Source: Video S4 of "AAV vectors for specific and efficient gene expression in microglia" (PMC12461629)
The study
The authors design AAV vectors meant to express a gene in microglia of the mouse brain, using the mouse Iba1 promoter plus microRNA target sites, and test where the gene is expressed and whether the method suits live imaging.

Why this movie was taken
Calcium-sensor brightness mixes shape and calcium changes, so they filmed GFP (shown in grey) to follow shape alone. Acute motor cortex slice from a wild-type C57BL/6J mouse, 3–4 weeks after AAV injection, at room temperature, no drug added. Single panel; spinning-disk confocal, 40× objective. If S4, each frame is a maximum projection of a z stack (40–73 µm deep) meant to cover a whole putative microglial cell. Stacks were taken every 6–9 s; the stated playback (15 frames/s, 100× real time) implies about 6.7 s per frame, about 5 min in all. No printed clock. Scale bar 10 µm.

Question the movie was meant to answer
What, if anything, changes in the shape and position of the GFP-labelled cell's parts over these minutes without stimulation?

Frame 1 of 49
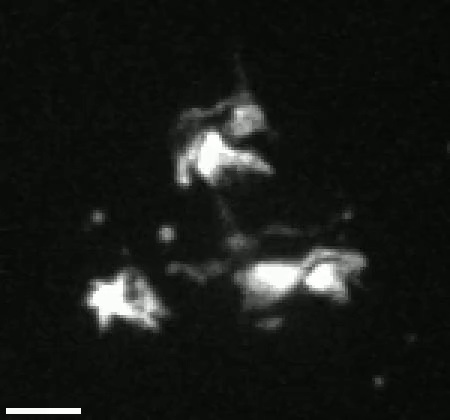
The putative microglial cell here fills with GFP made from an AAV. The Iba1 promoter favours microglial expression, and microRNA target sites should silence the transcript in other cell types. Because GFP does not report calcium, it mainly shows where the cytoplasm is, so the movie can test how much the cell reshapes itself without a drug. In other work, microglia in living brain keep a fairly stable soma while actin-driven processes extend and retract over minutes, sampling the surrounding tissue. Local ATP from damage can draw those processes toward it through P2Y12 receptors.

At the start, most of the GFP sits in three thick, irregular masses, each roughly 11–18 µm across, with short blunt arms or sheet-like edges. Faint, thin strands run between them near a small dim swelling, so these may be parts of one cell, though neighbouring cells overlapping in the projection are possible. Isolated spots about 2 µm wide could be process tips joined by strands too thin to detect, or detached fragments. The lower-left mass encloses a dimmer pocket, perhaps a vacuole or a gap between folds. This coarse form lacks an obvious finely branched arbor, possibly reflecting slicing or viral injection, but one frame cannot show whether anything is moving.

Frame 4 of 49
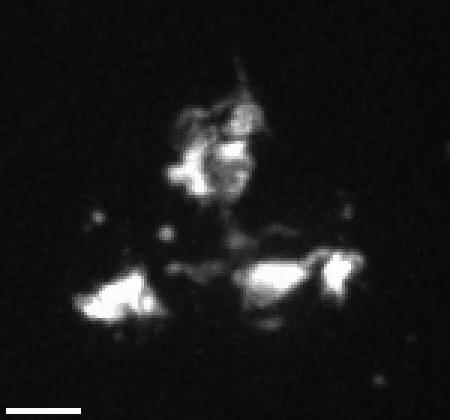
The cell is rapidly remodelling its thick, sheet-like ends while the rest holds still. In about 20 s, the upper mass draws back its pointed arm by roughly 3 µm and spreads into a rounded, cup-like form with a dim centre, then pushes out a blunt lobe on the opposite side. The lower-left mass extends outward as its dim pocket closes, so that pocket was more likely a gap between folds than a lasting vacuole. The outer lobe of the right-hand mass narrows and separates from its neighbour, leaving a thin bridge.

The large inner block of that mass, the central swelling and the isolated spots barely move, which argues against slice drift; the inner block may be the soma. Such local, unsynchronised changes fit actin-driven ruffling, with Arp2/3-type branched networks probably advancing some edges as others collapse. The cup resembles macropinocytic or phagocytic cups, but no uptake is visible. Brightness probably follows local cytoplasmic thickness, because a maximum projection does not add stacked sheets.

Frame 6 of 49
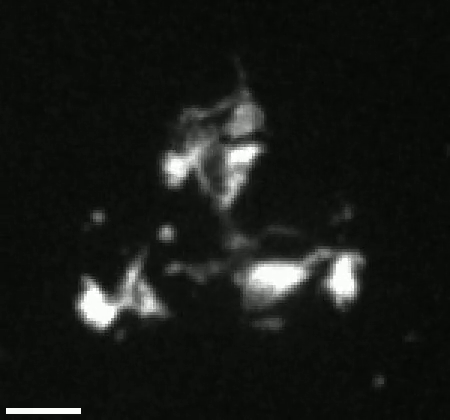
The cell is moving cytoplasm into rounded end lobes and thinning the sheets behind them, within about 13 s. In the lower-left mass, the middle thins to a narrow neck between a compact outer lobe, which gains little reach, and the inner part. There, a triangular wedge stays in place while the sheet beside it dims and draws out into a spike about 3 µm longer. Most of this separation occurs in the first half of the interval. The upper mass's blunt lobe rounds into a knob on a narrow stalk, while the cup's nearby wall thins to a rim and its opposite wall becomes angular. The cup remains open, so there is still no sign of completed uptake.

Actomyosin contraction may be pushing cytoplasm into the lobes while actin supports the spike, although the spike could also be a strand left by retreating membrane. The inner right block and spots stay put.

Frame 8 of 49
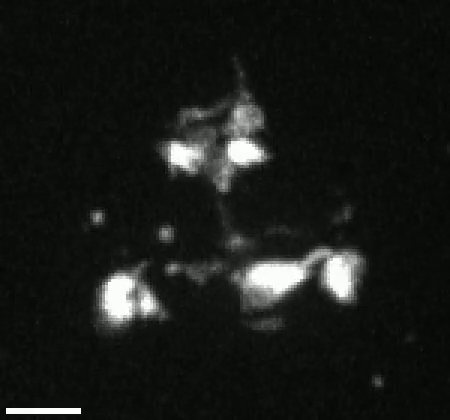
The cell is pulling its extended ends back and gathering cytoplasm into compact lobes, within about 13 s. In the lower-left mass, the outer lobe first lengthens sideways, then rounds up as its far edge retreats nearly 3 µm, closing the neck against an inner wedge whose pointed corner stays anchored. That neck was therefore a reversible narrowing, not the start of pinching off. The spike dims and shortens by about 2 µm, so it was short-lived, whether pushed out by actin or left by retreating membrane.

The upper cup loses its hollow first. Its lower tip then withdraws about 2 µm and dims as GFP concentrates in the outer wall, which pushes out a small point. No enclosed vesicle remains visible, which favours ruffle collapse over uptake. A thin strand still links the tip to the central swelling, supporting continuity within one cell. Actomyosin contraction probably drives the gathering, with actin loss letting sheets collapse. The inner right block and isolated spots remain steady.

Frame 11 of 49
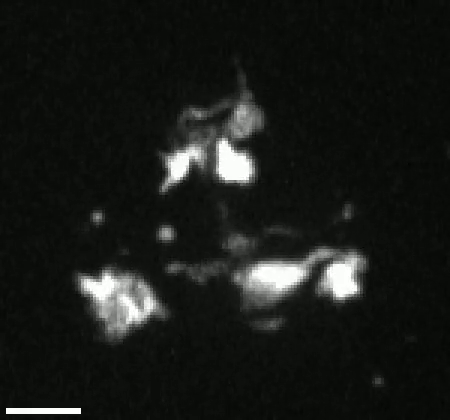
The cell reverses its recent gathering and spreads again, over about 20 s. The lower-left mass opens its rounded lobe into an angular sheet, pushing an outer corner about 2 µm outward mostly in the first two-thirds, then thinning its middle into dimmer cytoplasm crossed by ridges. Its inner corner stays anchored. Arp2/3-driven lamellipodial actin probably leads this spreading, with ridges marking folds or thicker cytoplasm. At roughly 8 µm/min, this outpaces the few µm/min usual for microglial branches elsewhere, and looks more like ruffling.

The upper outer lobe elongates, then loses that extension as a narrow prong appears on its outer underside. An earlier prong may have swung across or been replaced. Its partner retracts its side point and fills downward about 2 µm, while the dim tip between them disappears.

The strand's upper connection also fades from view, weakening my earlier support for one cell, although a thinner link could remain. The right-hand outer lobe reshapes modestly; the inner block and isolated spots stay put, again excluding slice drift.

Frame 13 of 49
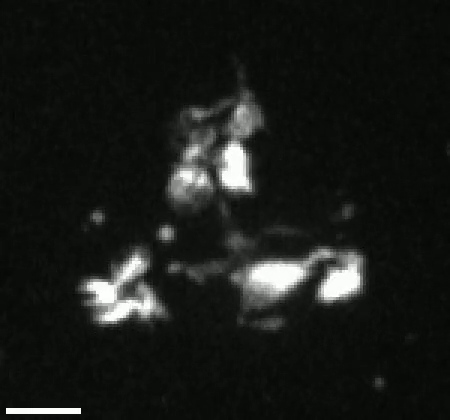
The cell switches its two most active ends in opposite directions within about 13 s. The upper outer lobe unfolds from a compact, pronged form into a dimmer, rounded fan about 6 µm across, advancing roughly 3 µm toward the cell's middle and absorbing the prong. Its lower GFP thins as its area grows, so existing cytoplasm is probably spreading into a sheet led by branched actin, although a pressure-driven bleb is possible.

The lower-left mass does the reverse: its thin outer sheet withdraws about 2–3 µm in the first half, and its middle opens into a dark gap as GFP concentrates in bright arms. One arm then reaches or swings about 3 µm farther, while the inner corner stays anchored. The former ridges thus probably held thicker cytoplasm.

The strand from the central swelling again approaches the upper mass, so its earlier fading was not clear evidence of lost connection. The inner right block and isolated spots stay fixed.

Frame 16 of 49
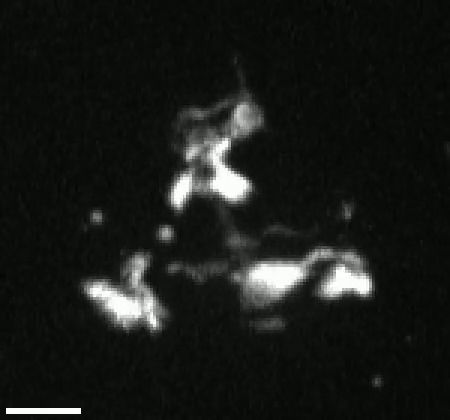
The cell's thick ends keep exchanging sheets for compact lobes while its core stays still. The upper fan collapses within about 7 s, from roughly 6 µm across to a dense rod half as wide, but its far tip hardly withdraws. Sideways folding of a thin sheet, or its turning edge-on, fits better than the bleb I considered, since blebs elsewhere usually retract more slowly.

Its partner then bends, mostly midway through the interval: the outer side caves in by about 3 µm, and the lower lobe fills out. A dim sheet now bridges the two lobes, supporting their continuity.

In the lower-left mass, the separate outer arms merge into one dense bar and the dark gap shrinks, while the inward arm thins and dims. Cytoplasm may be shifting between them, so the gap again behaves like space between folds. The right outer lobe notches and extends about 1 µm. Local actin turnover and contraction probably drive these changes; the steady inner block and spots still argue against drift.

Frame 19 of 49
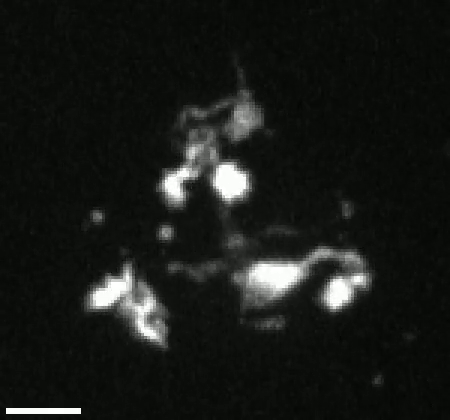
The cell's active ends are now splitting into dense, rounded lobes and thin sheets over about 20 s. In the lower-left mass, the dense bar opens within about 7 s into a dim, textured sheet reaching roughly 2 µm farther from the cell's middle. At about 18 µm/min, this is near the fastest lamellipodial protrusion seen in other cell types (PMC3086868), so it could be actin growth, unfolding of existing membrane, or both. The sheet then narrows into bright ridges without losing reach, while the compact outer lobe swings around and the inward arm thins to a short spike.

In the upper mass, the inner lobe rounds into a ball about 5 µm across as its upper arm dims, and the outer lobe bends into a hook. The sheet bridging them fades, so it was a transient fold, not lasting evidence of continuity. Undetectably thin links may remain, so pinching off is not shown.

The right outer lobe rounds up and swings about 2 µm downward, until it hangs from the end of its arched stalk by a narrow neck. Cortical actomyosin tension probably gathers cytoplasm into these lobes, while the steady inner block and spots indicate local control.

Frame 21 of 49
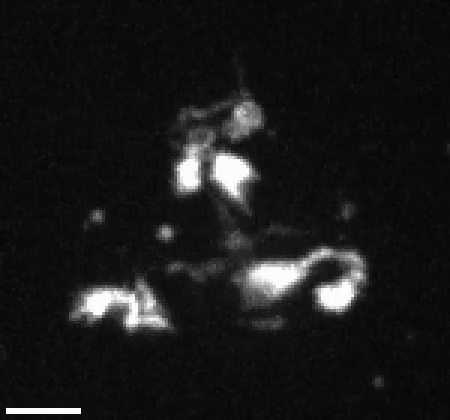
The cell is swapping which parts of its active ends extend, over about 13 s, without much net growth. In the lower-left mass, the outer lobe advances roughly 2 µm outward while the lower sheet draws back about as far, most clearly in the second half, leaving the mass arched over a dark gap. The inward spike fades, exposing the apex of the triangular wedge beside it. The wedge itself has not moved, so it still behaves like an anchored base on which the sheets turn over. Local actin disassembly with contraction probably withdraws one fold as polymerisation or unfolding exposes another.

In the upper mass, the outer lobe's hook straightens and shortens by nearly 2 µm into a compact block, whereas the inner ball turns angular, first with a side corner, then a tapering tail. Its roundness was therefore transient.

The right outer lobe fills its notch and joins its curved stalk more broadly, arguing against pinching off there. The inner block and isolated spots remain fixed.

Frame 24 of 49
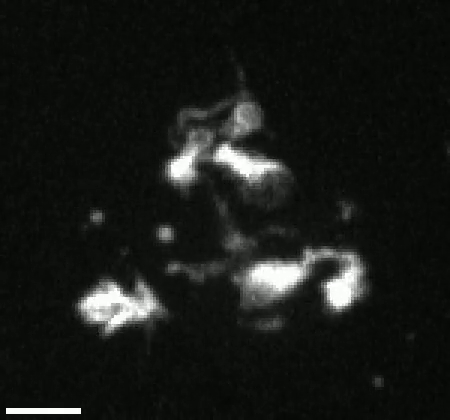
The cell's upper inner lobe swings its bulk outward and unrolls a sheet, over about 20 s. Its tapering tail turns away from the central swelling as the block stretches into a diagonal bar. In the last step a dim fan opens beside the bar, leaving the lobe reaching about 4 µm farther. The bar is probably thick cytoplasm feeding a thin, actin-led ruffle, although a fold turning face-on could also contribute. The neighbouring outer lobe draws out a narrow neck behind its shifting tip.

The lower-left mass withdraws its lower inner ridge and fills the arch, so bright ridges now surround a dimmer pocket. This resembles a ruffle cup, but uptake is not shown. A faint hair about 3 µm long remains beneath it, possibly a retraction fibre or filopodium.

The central strand stays put while the lobe's tail swings away, so my earlier link between that strand and the lobe tip may have been only overlap. The inner right block stays still while its outer lobe shifts about 1 µm.

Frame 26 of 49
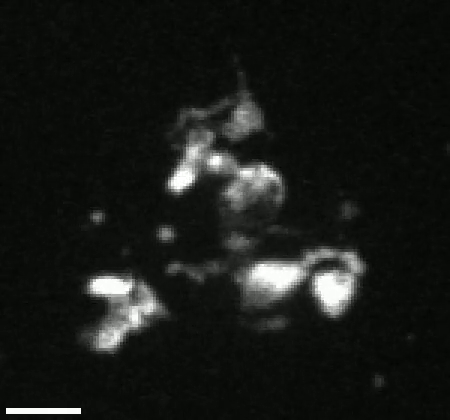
The cell opens one fold and spreads another within about 13 s. In the lower-left mass, the ridges around the dim pocket part within about 7 s, so it becomes an outward-facing cleft between two arms. This argues against sealed uptake there. The upper arm then condenses into a dense bar about 6 µm long while the lower arm swings roughly 2 µm away, perhaps as contraction gathers cytoplasm unevenly. The hair beneath is gone by the first step, so it was short-lived.

The upper inner lobe's bar breaks into a small knob and a textured, bright-rimmed sheet about 8 µm across. Its dim veil nears the central swelling, consistent with thick cytoplasm feeding a spreading, actin-led ruffle. The central strand keeps its position until the veil arrives and is then hidden, as expected when a brighter sheet overlies it in a maximum projection, so this is not evidence that the strand remodels.

The right outer lobe swells about 1.5 µm inward, mainly late, as its descending stalk thins, suggesting cytoplasm draining into the lobe. The inner block and isolated spots hold still.

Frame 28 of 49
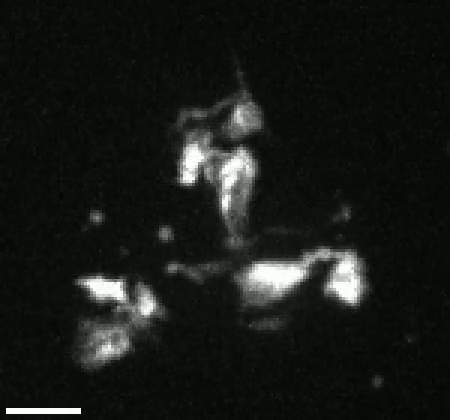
The cell folds its upper inner sheet into a long, tapering process within about 13 s. The sheet's outer edge pulls in by roughly 3 µm, narrowing it from about 8–9 to 5 µm. A dense ridge forms along the opposite edge in the first half, then joins the thick upper end as the tip extends to the central swelling. This looks more like a ruffle rolling up or turning edge-on than growth of a new branch; actomyosin contraction may help. Contact with the swelling could be continuity or overlap. The small knob loses its density, while the neighbouring outer lobe shortens and thickens.

The lower-left mass does the opposite: its lower arm spreads into a dim sheet about 2 µm farther out, mostly in the first half, as the upper arm sharpens outward.

The right outer lobe briefly points inward, then draws back about 1.5 µm and rejoins its stalk broadly, so the earlier swelling was reversible. The inner block and isolated spots stay fixed.

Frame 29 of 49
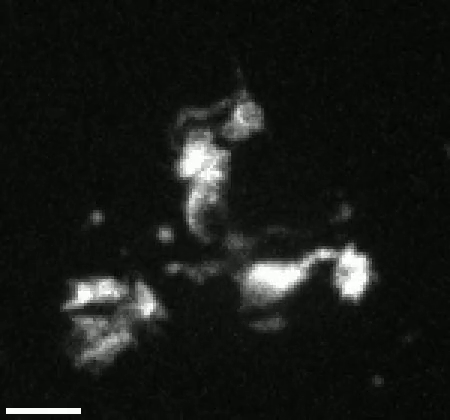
The cell swings its upper inner lobe sideways against the outer lobe within about 7 s. The inner lobe's far edge moves roughly 4 µm while the outer lobe's outside edge stays put, so the two now form one dense mass with a thinner, curved tail. A dim bridge already joined them, so actomyosin contraction may have drawn them together. At over 30 µm/min, the move is about twice the fastest lamellipodial protrusion reported in other cell types (PMC3086868), so it better fits an existing sheet folding or pivoting than actin polymerisation alone. Fusion is not shown, as the lobes may only overlap in projection.

The tail leaves the central swelling, which stays behind, so their contact was overlap or a brief touch rather than a stable junction.

In the lower-left mass, the upper arm's dense bar spreads into a broader sheet reaching nearly 2 µm farther out, while the lower sheet breaks into ridges around dimmer cytoplasm. The right outer lobe shifts about 1 µm outward and narrows its join to the stalk. The inner right block and isolated spots stay fixed, which excludes whole-slice movement.

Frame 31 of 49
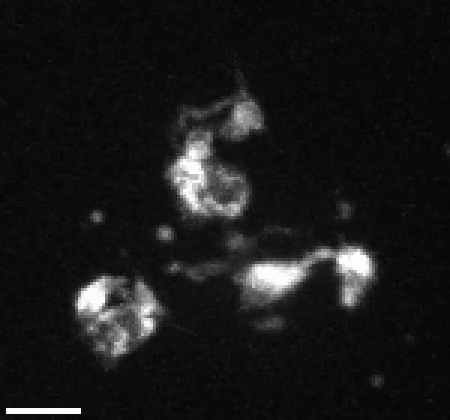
The cell is unrolling its upper inner lobe into a cup-like ruffle while gathering the lower-left end, over about 13 s. In the first half, a dim veil spreads beside the dense mass and the tail swings back toward the central swelling. The tail then shortens as the veil advances about 3 µm sideways and gains a brighter rim, leaving a C-shaped fold. Thick cytoplasm probably feeds an actin-led sheet whose edge curls or thickens. The brief approach and withdrawal again argue against a stable junction with the swelling, and no uptake is visible.

In the lower-left mass, the outer point retracts nearly 2 µm as GFP collects in a rounded lobe, perhaps through contraction. A ridge fills the old cleft while a dark pocket opens within the former bar, so this pocket is not simply the cleft sealed shut.

The right outer lobe shifts cytoplasm into its upper end as the lower end narrows, with little net movement. The inner block and isolated spots stay fixed, as does the dim block above the active upper lobes, so remodelling remains local.

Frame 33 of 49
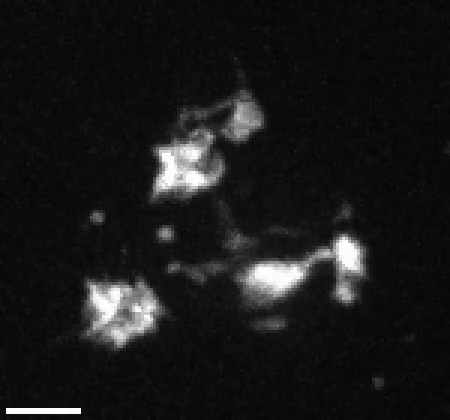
The cell is withdrawing the cup-like sheet of its upper mass and packing that cytoplasm against the opposite side, over about 13 s. The cup's rim pulls back about 3 µm and its hollow shrinks to a crescent, while the mass's outer edge advances about 2 µm and, in the second half, sharpens into two corners. Actomyosin contraction with loss of sheet actin could collapse the ruffle; no sealed vesicle shows, again arguing against uptake.

As the sheet leaves, the faint strand above the central swelling reappears in the place it held before the sheet spread over it, so it was masked rather than lost and is not a new retraction fibre.

The lower-left mass also compacts: its lower tip and outer edge each withdraw by 1–2 µm, its dark pocket narrows to a slit and then fills, and the rounded lobe becomes angular ridges, so the pocket was a transient fold. A faint hair, perhaps a filopodium or retraction fibre, appears at the outer side.

The right outer lobe shifts about 1.5 µm upward, mainly late. The inner block and isolated spots stay fixed.

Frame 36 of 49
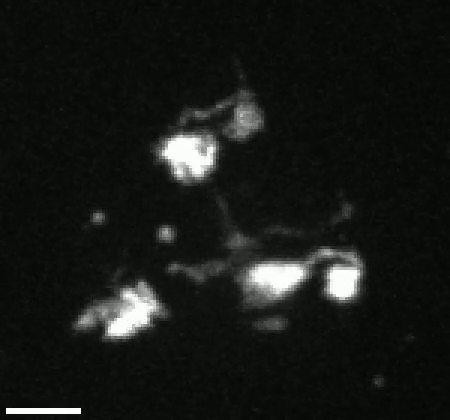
The cell is drawing its active ends into dense lobes over about 20 s, and the right outer lobe moves its cytoplasm down along itself. That lobe's two parts merge in the first half. GFP then collects in a compact block at the lower end, while the upper part thins into an arched stalk. The bulk shifts about 4 µm but the lower tip gains no reach, so contraction-driven flow or folding fits better than growth. The unbroken stalk argues against pinching off.

The upper mass fills its crescent within about 7 s, briefly sharpens an outer point, then withdraws its lower spike by about 2 µm and rounds up. The strand above the central swelling stays in place, which favours earlier masking over a retraction fibre from this mass.

The lower-left mass splays into spikes within about 7 s, then gathers into a diagonal bar while a dimmer arm extends about 1.5 µm outward. A faint hair near the withdrawn upper spike may be its retraction fibre. The inner block and isolated spots stay fixed.

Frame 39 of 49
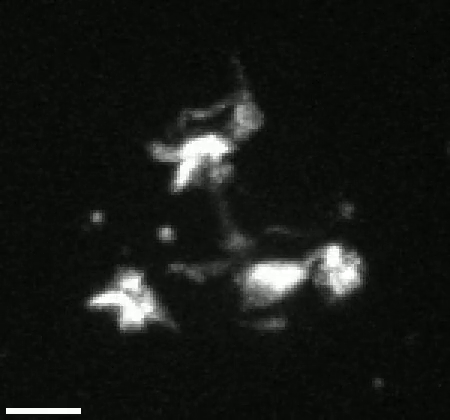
The cell partly reverses its recent gathering: the upper and right ends open out again within about 20 s, while the lower-left end trades one arm for narrower points. The right outer lobe sends cytoplasm back up from its compact block, slowly at first. In the last 7 s it unfolds into a rounded, textured sheet 6–7 µm across, filling the space beneath its arched stalk. The downward shift was therefore reversible and the stalk stayed connected; pressure-driven flow or unfolding is more likely than new growth.

The upper mass first becomes star-shaped, then abruptly splits into a dense arch with an outer arm, a lower leg and a dim inner lobe. Its inner edge advances about 2 µm toward the steady dim block. The dim lobe now meets the central strand, but overlap remains possible.

The lower-left mass withdraws its dim outer arm, briefly encloses a dim pocket, then draws out an outward spike and a thin inner tail. The pocket opens again, giving no sign of uptake. Actin probably supports these points, although stretched membrane could also leave the tail. The inner block and isolated spots stay fixed.

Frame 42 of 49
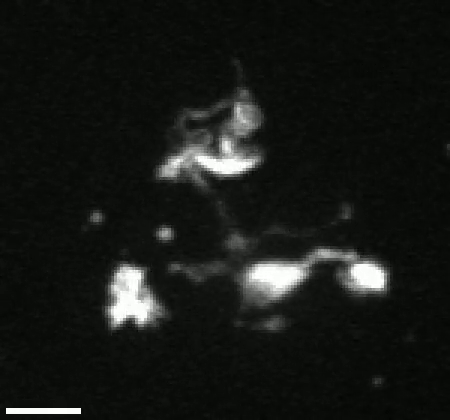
The cell lengthens its right outer process while compacting its end, over about 20 s. The lobe's sheet condenses into a dense block, its dim pocket filling as it goes, and the block moves outward. The far edge gains 3–4 µm, roughly 2 µm of that in the last 7 s, as the arched stalk lengthens behind it. Unlike the earlier shift, this adds reach, probably through stalk unfolding or stretching as contraction and pressure move cytoplasm outward.

The upper mass loses its lower leg and flattens into a crescent that reaches about 3 µm farther under the steady dim block, mostly in the middle step; a short stub then rises toward that block. A dim stem now runs from the mass's underside straight into the central strand, which favours a real connection there over chance overlap. The lower-left mass swings its outward spike down, then gathers densely, withdrawing about 2.5 µm on its outer side.

A faint strand, near the limit of detection, links the spot above the right lobe to the central swelling's side branch, supporting a process tip rather than a detached fragment there. The inner block and other spots stay fixed.

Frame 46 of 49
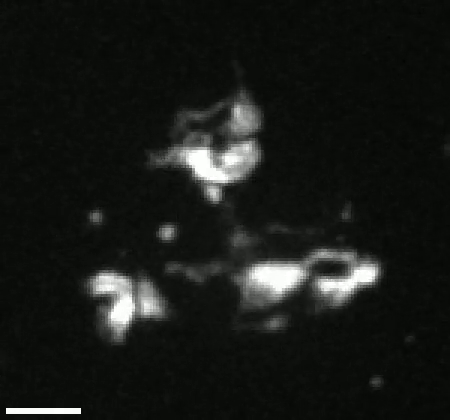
The cell reopens all three active ends into curled sheets and hooks over about 27 s. The right outer lobe's block first squares up, then sends an arm about 3 µm back beneath its stalk. In the last 7 s the arm lifts toward the inner block, almost encircling a dark space, while the far edge retreats about 1 µm. Cytoplasm is probably being redirected into an actin-supported fold; this loop may enclose tissue space, but neither sealing nor uptake is shown.

The upper crescent curls up along the dim block, briefly forms a thin-walled ring, then fills into a cleft lobe. Its outer arm thins and gains about 2 µm before partly retracting. Below, the dim stem leading into the central strand gathers into a small dense knob, which the mass then meets. The strand beyond dims but keeps its course, so cytoplasm may be moving along it, perhaps by local contraction.

The lower-left mass unfolds into a hook reaching about 2.5 µm outward. A narrow dark cleft now parts this hook from the inner wedge, which has not moved; the moving sheet has drawn away from its base, although links too thin to detect may remain. The inner block and isolated spots stay fixed.

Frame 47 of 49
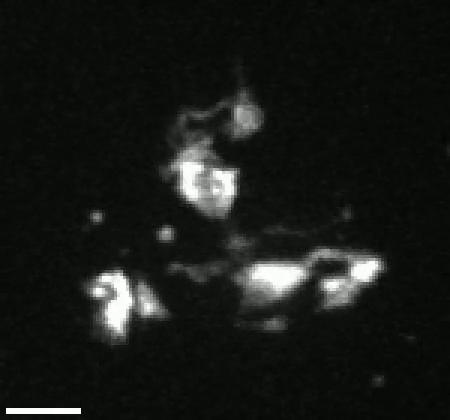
The cell pulls its upper mass away from the dim block and turns it toward its centre within about 7 s. The side edge withdraws roughly 3 µm and the outer arm about 2 µm, while the lower edge drops 4–5 µm over the site of the small knob, ending about 2 µm beyond it. At about 40 µm/min, this again suggests pivoting or unfolding of existing cytoplasm, perhaps with contraction, rather than actin growth alone. The dim block stays behind, so their contact was not a firm attachment. A dim sheet still joins the mass to the wavy strand above, probably acting as its stalk. The dimmer interior resembles a cup, with no uptake shown.

The lower-left hook curls tighter around a small dim pocket, still parted from the fixed inner wedge. The right outer arm draws back about 1 µm from the inner block, widening the loop's opening and arguing against sealing. The strand toward the spot above remains traceable only near the limit of detection, so it adds little to the case for a process tip. The inner block stays fixed.

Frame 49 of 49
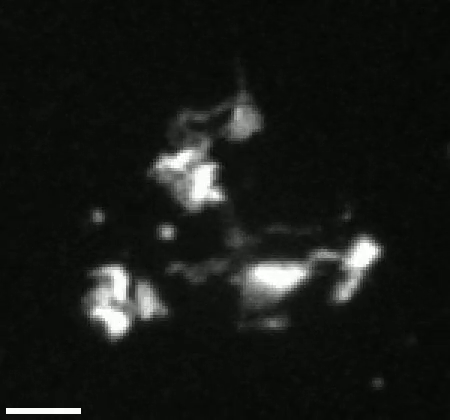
The cell withdraws its right outer arm and tilts the end of that process upward within about 13 s. In the first half the arm narrows and pulls back about 1.5 µm from the inner block, so the loop becomes an open hook, arguing further against sealed uptake. The dense end then swings up about 2 µm on a shorter stalk, more like pivoting, perhaps with contraction, than growth.

The upper mass briefly dips, then draws back its lower and side edges about 2 µm while its outer arm regains a similar distance. Its cup resolves into two dense ridges split by a cleft. The lower-left hook compacts, then reopens into two dense lobes around a dimmer sheet.

The strand to the right-hand spot fades again, so its continuity is only intermittently supported. The inner block and spots stay fixed, so unstimulated remodelling remains local. Because cytoplasmic GFP redistributes this much, shape alone could mimic local calcium-sensor brightness changes.

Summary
The cell, a putative microglial cell filled with AAV-driven GFP, combines a steady core with three restless, thick ends. Each end turns over on a base that stays put: a triangular wedge in the lower-left mass, a small root in the upper mass and an arched stalk on the right. Actin-led ruffling, folding and actomyosin contraction probably drive those ends, but the movie shows only where cytoplasm goes. Times are approximate.

From 0 to 80 s, the upper mass loses its pointed arm, forms and loses a cup, then spreads a fan while the lower-left mass opens and condenses. By 100 s, the fan has collapsed into a rod. Reshaping is generally fastest from about 155 to 215 s, mainly in the upper and lower-left ends: the upper inner lobe unrolls an 8 µm sheet, which folds into a tapering process, swings against its neighbour by 190 s and reopens as a cup. By 235 s, the upper mass is compact and the right outer lobe has gathered below its arched stalk. That lobe unfolds by 255 s, reaches outward by 275 s, curls into a loop by 300 s and becomes an open hook at 320 s. From about 290 s the lower-left hook stands apart from its wedge. The inner right block, possibly the soma, stays put throughout.

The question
The movie answers this partly. Without added drug, the thick ends clearly change shape within single 7 s steps, shifting edges by 2–5 µm, and repeatedly swap sheets for dense lobes. Frames 1, 13, 26, 36 and 49 show this, and frames 28–29 and 46–47 show the fastest swings. The inner right block, dim upper block and isolated spots hold position (the spots within about 0.2 µm), excluding slice drift. Each end covers only about 27–43 µm² at a time, with little net change, but sweeps three to four times that area in five minutes, so cytoplasm is redistributed rather than added. Net displacement is small: the upper mass and right process each end about 2–3 µm farther outward on one side, while the lower-left mass stays in its territory. The central strand keeps its course throughout and disappears only where brighter sheets lie over it; the strand to the right-hand spot stays near the limit of detection. In another GFP movie from this set, with no drug label, a steady soma also carries process ends that keep reshaping, so this behaviour is not peculiar to this cell. Full continuity, cell identity and depth movements remain unresolved in projection, the densest lobes are too bright in the display to compare GFP levels, and slicing or infection could contribute to this activity.

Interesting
1. The cell's ends remodel within small territories, on fixed bases beside quiet regions. Local actin control, perhaps by Rac signalling, could keep surveying confined to chosen sites. I am confident about the pattern, not the cause. Filming an actin reporter and applying Arp2/3, Rac or myosin inhibitors would test it.

2. Some edges move at about 30–40 µm/min (frames 28–29 and 46–47), roughly twice the fastest lamellipodial protrusion reported in other cell types (PMC3086868), suggesting stored membrane folds swing or unroll. I am moderately sure of the speed, given 6–9 s per stack, and less sure of the mechanism, because projection can hide depth motion. Faster volumetric imaging with a membrane label would separate folding from growth.

3. Cups and loops form and reopen or collapse repeatedly (frames 4–8, 24–26 and 46–49). They may be failed macropinocytosis or tissue sampling. I am confident that several reopen, but small vesicles excluding GFP could be missed. Extracellular fluorescent dextran plus a membrane label would test uptake.

